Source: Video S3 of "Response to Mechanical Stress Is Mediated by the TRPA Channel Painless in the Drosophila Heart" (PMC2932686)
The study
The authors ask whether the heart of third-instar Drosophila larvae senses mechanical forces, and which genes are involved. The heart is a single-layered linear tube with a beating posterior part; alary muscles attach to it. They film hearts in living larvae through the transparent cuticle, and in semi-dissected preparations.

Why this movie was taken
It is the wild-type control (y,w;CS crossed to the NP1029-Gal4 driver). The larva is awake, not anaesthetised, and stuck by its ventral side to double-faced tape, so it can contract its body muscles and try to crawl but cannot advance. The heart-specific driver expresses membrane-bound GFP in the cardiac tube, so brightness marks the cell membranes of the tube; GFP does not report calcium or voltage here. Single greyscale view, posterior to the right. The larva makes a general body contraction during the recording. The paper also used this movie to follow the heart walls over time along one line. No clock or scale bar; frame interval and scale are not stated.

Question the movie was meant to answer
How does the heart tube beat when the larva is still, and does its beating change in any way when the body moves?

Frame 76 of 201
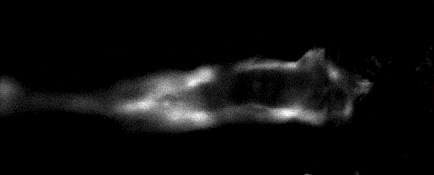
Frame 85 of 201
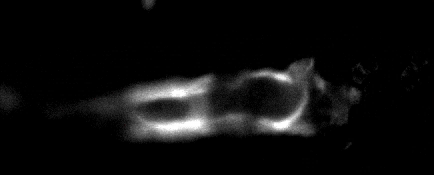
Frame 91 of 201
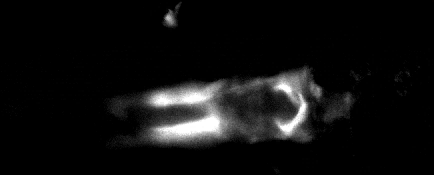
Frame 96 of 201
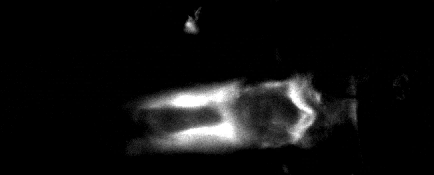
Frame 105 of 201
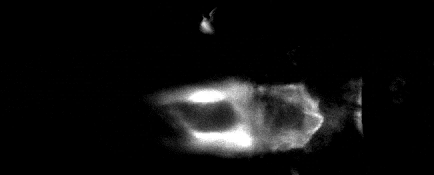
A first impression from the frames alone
The heart arrests in the relaxed state during body contraction, after graded slowing. Seen: resting contractions come about every 7 frames. As the tube crumples, the gaps lengthen to about 8 and then 12 frames. After the systole begun at frame 72 no clear one appears until 139, and the outer walls stay apart throughout. The contractions near 60 and 72 are still deep in an already deformed tube, so simple jamming explains the pause poorly. Established: the larval beat is myogenic. Inference: deformation is probably sensed and suppresses the pacemaker. A circulating signal released with body movement, or weak beats hidden by folds, remain possible.

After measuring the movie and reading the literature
Fly heart pauses, relaxed, while the body contracts
When a fly larva squeezes its body, its heart stops beating for about nine beats and restarts as the body lets go; the pause is real, and it is the published result this movie was made to show.

First, what this movie cannot test. It shows wall movement in one intact larva and one body contraction. It cannot show voltage, calcium or cause.

The observation stands. The heart beats every 7.0-7.3 frames at rest. As the body shortens, the next intervals are 7.6, 7.7 and 12.2 frames; after the contraction starting at frame 72 no beat is found until frame 139, about nine resting cycles. Kymographs at five places agree. During the pause, tracked walls narrow briefly by at most 2 px, except once by 7 px in a single column, where the frames show a fold shifting. Even the busiest pause frame moves less than the quietest resting frame.

There are limits. Artificial beats added to the movie show that my global measure would catch 4% shortening late in the pause but needs about 8-15% early on. Normal beats are about 30%. So full beats are excluded; faint early ones are excluded only by the wall tracks. The stop is diastolic, though at first the tube is half way to its resting width. 'Graded slowing' rests mainly on one long interval.

The interpretation is supported. The pause appears in 2 of 2 wild-type larvae and 1 of 1 heart-specific rescue, and is absent in 2 of 2 larvae with reduced painless, which keep beating while folded. Jamming is unlikely, since the heart contracts deeply at frames 60 and 72 when already distorted. These are single larvae; the wider claim rests on the paper's numbers.

The paper reports it all. Fig 1B is a trace of this same movie marked 'Heart arrest', and its legend gives the slowing and the diastolic arrest. It shows action potentials stopping during body contraction, pauses from direct pressure and swelling, their loss in mutants and restoration by cardiac re-expression. Against a simple account, RNAi hearts still pause under direct pressure, more briefly, and Painless has not been shown to sense force itself. A neural contribution is not excluded.

Leftovers: the legend's '2 sec' is shorter than its own arrow, about 3.5 s; the first intervals after the pause are slower, not faster, than rest; and the knockdown heart called regular slows by roughly a third during contraction, while the mutant slows only slightly. Incomplete knockdown is the likeliest reason.

Verdict: real, correctly interpreted, already published in this paper. Nothing in the submitted finding remains new.

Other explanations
1. Mechanical jamming. Against: deep beats at frames 60 and 72 in an already folded tube; S4 and S5 (2 of 2) beat while folded; action potentials stop (Fig 1F). For: folding at frames 80-138 is more extreme than at 72, and I did not match fold severity between movies. About 4%.
2. Weak beats hidden by folds. Against: wall dips of at most 2 px, apart from one explained 7 px dip, and Fig 1F. For: global indices would miss beats below about 8% early in the pause. About 4%.
3. Neural or circulating signal released with movement. Against: heart-driven knockdown and rescue; pressure and swelling act in semi-dissected hearts. For: here signal and deformation coincide and nerves are intact; in tethered flies mechanical threat slows the heart through DA-WED neurons (PMC13739268). About 11%.
4. Focus, drift or splicing. Against: no duplicated frames, several independent columns. About 1%.

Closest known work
PMC2932686 (opened; source paper): same movie, arrest, slowing, diastolic state and interpretation. Nothing in the submitted finding is left as new.
PMC9515499 (opened, passages): Piezo in the fly heart; hypotonic stress lengthens the diastolic interval in controls, and loss of Piezo gives diastolic arrest. Same: mechanical stress and arrest. Differs: arrest tests in adult hearts; Piezo protects against arrest.
PMC13739268 (opened, passages; abstract): air-puff threat slows the heart in tethered flies via dopaminergic neurons. Differs: neural route, threat stimulus.

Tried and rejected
Wall tracking failed at some columns in dim or folded frames (dropouts to about 10 px), so widths are medians over seven columns and are not used after frame 153. Intensity peaks at 95 and 107 rejected as beats (no wall movement). A narrowing at x=260, frames 126-127, rejected as a fold shift. My first spike-in, over the whole pause, overstated sensitivity; repeated in two windows it was weaker early on. Whole-frame timing in S4 missed beats during contraction; local regions used instead, with uneven agreement before frame 80. S2 could not be timed. S7 not opened.

